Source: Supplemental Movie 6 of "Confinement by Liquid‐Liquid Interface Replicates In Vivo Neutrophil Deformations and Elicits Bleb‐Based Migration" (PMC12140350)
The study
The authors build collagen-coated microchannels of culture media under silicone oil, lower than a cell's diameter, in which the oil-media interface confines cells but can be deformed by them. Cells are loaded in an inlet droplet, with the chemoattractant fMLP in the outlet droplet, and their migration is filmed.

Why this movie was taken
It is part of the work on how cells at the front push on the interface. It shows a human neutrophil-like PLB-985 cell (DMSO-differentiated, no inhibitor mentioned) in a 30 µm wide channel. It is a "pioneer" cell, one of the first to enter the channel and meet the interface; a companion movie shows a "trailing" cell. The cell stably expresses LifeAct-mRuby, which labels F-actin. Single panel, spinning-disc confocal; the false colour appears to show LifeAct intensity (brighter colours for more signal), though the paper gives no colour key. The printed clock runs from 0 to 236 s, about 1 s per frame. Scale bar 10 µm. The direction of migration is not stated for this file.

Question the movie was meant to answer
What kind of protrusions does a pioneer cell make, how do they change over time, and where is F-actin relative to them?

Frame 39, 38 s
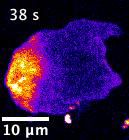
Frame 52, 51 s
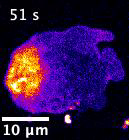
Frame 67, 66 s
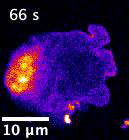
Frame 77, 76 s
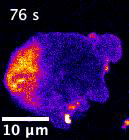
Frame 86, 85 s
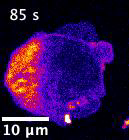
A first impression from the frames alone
Blebs that run sideways go mostly toward the front, rarely toward the rear. Seen: most laterally running blebs extend frontward and often overhang their neighbour: about 32-36, 91-93, 111-113, 154-158, 163-164, 172-174 and 194-196 s. The clear exception is the lobe of 84-85 s, which spreads rearward. Inference: membrane-cortex attachment or cortex strength may fall from rear to front, so detachment propagates up to the rear boundary and then only forward. This could turn flank blebs into frontward protrusion without a lamellipodium. Known: ezrin/radixin/moesin linkers are commonly enriched at the rear of polarised leukocytes. Not measured: linker levels, or the resistance of the interface, which could also steer the blebs.

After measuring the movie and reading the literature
Side blebs in one neutrophil often spread frontward
In one squeezed neutrophil-like cell, 10 of 13 bubble-like protrusions that ran along its sides went toward the front, but half of those came from one spot and there is more free edge toward the front than the back, so a directional rule is not shown.

First, what is missing or went against the claim. The cause (linkers or cortex strength) cannot be tested here, no other movie gave a scorable set (0 of 4 opened), and the forward bias as a count does not survive a free-edge null at the observed rear limit.

The cell migrates to the right: Fig 6E shows this same cell with a rightward arrow. Blebs form on its front and flanks.

The sideways runs are real. Lobes appear on the upper flank and advance along the edge within seconds, for example at 32-37, 111-113 and 171-173 s. I segmented every outline and detected fast edge gains. Of 21 flank events, 13 ran laterally more than 1.5 µm: 10 forward, 3 rearward. Other settings gave similar shares, p = 0.06-0.18. All seven forward windows of the first reader were recovered; its exception at 82-86 s is confirmed, and two smaller ones (23-25, 116-120 s) were missed. Forward runs are one-sided: the front end travels 2.4-9.8 µm while the rear end hardly moves.

Two facts weaken a directional rule. Five of seven upper forward runs begin within about 2.6 µm of each other; counted once, 6 of 9 go forward. And a flank onset has more bleb-capable edge ahead than behind: with the rear limit at about 24 µm from the front pole, edge length alone predicts 8.3 of 13 and P = 0.24 for 10 or more. Only a 30 µm limit reaches P = 0.049. In favour, mean run length is biased forward (p = 0.007 if events were independent). What remains is narrow: near one site five runs went forward and one rearward, although the edge behind could detach.

The proposed cause is not supported. Local LifeAct was brighter ahead in 7 of 10 forward runs, but over all 13 runs 8 went toward the brighter side, near chance; correlations were weak. This does not exclude a linker gradient. Concavity was inconclusive, 6 of 10 versus 2 of 8. New lobes can override older ones, so bleb history may set the start site; that is inference.

S7 lacks clean flank runs; S4 suggests lateral travel along the leading face.

The paper counts blebs but, in what I read, does not score spread direction; Fig S11 images were not seen. The nearest opened paper, PMC5532237, links geometry and an adhesion gradient to where blebs form, and PMC5709380 models propagating detachment. One-way spread after onset is what is left, from one cell.

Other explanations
1. Cell-wide rear-to-front fall in cortex strength or linkers (reader's idea), about 15%. The needed test, a linker reporter, does not exist in these movies. For: 10 of 13 forward; rear linker enrichment in other bleb-moving cells. Local LifeAct gives no support: the ring ahead was brighter than behind in 7 of 10 forward runs (peak spots also 7 of 10). But all 13 directional runs together went toward the brighter side in 8 and the dimmer in 5, near chance, and two of three rearward runs went toward the dimmer side. Run versus gradient: rho 0.17-0.36 over five settings, toward brighter edge, p = 0.04-0.35; flank events alone -0.02 to 0.26, none significant. LifeAct does not report linkers and the ring includes cytoplasm.

2. Interface, neighbouring lobe or debris steers the path, about 15%. For: the 82-86 s rearward run had a prominent older lobe in front; debris sits at the lower flank. Against: other runs overhang older lobes. The oil boundary is not visible, so untested.

3. Concave edge ahead draws the bleb, about 5%. Ahead more concave in 6 of 10 forward runs versus 2 of 8 non-directional: slightly for it, too few to decide. The 23 s run went away from the more concave side.

4. Imaging artefact (one plane, spread in z), about 5%. Against: fronts advance in plane over 2-7 frames and survive threshold changes.

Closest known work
Nearest opened: PMC5532237 (passages). Dictyostelium under agarose: concave flanks beside pseudopods favour lateral blebs, and a front-to-back adhesion gradient (talin) improves prediction of where blebs form. Same: polarity and geometry of bleb sites. Differs: site selection, not direction of spread after onset. What is left as new is only the one-way spread after onset, in one cell.

PMC9337749 (opened) and PMC3989058 (opened): reviews; rear ezrin or talin biases bleb formation frontward. Differs: formation site.
PMC5709380 (opened): model in which adhesion failure propagates past a threshold; no directional bias in the passages read.
PMC12699424 (abstract-length text only): talA nulls make fewer, smaller blebs, so linkers are not simple brakes.
PMC7588466 (search abstract only): E-cadherin friction confines blebs to the front in germ cells.
PMC11535515 (search abstract only): ERM-knockout macrophages still migrate and keep cortex mechanics, a caution for ERM explanations in leukocytes.
From memory, untested: "circus movement" blebs; search found no paper on them.

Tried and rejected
Duplicate or spliced frames: none seen. Threshold or lag dependence: forward share stable, p never below 0.05. A first folded arc coordinate made front-pole events look rearward; replaced by a signed one. Front events: of 8, two ran away from the pole and two toward it, so no general convergence on the front. LifeAct gradient as guide: no consistent effect. Concavity: 6 of 10 versus 2 of 8, inconclusive. One script failed with a syntax error. S7 detection too poor for a directional score. Not run: sign-flip test with the shared site collapsed, blind scoring by eye; no calls left.

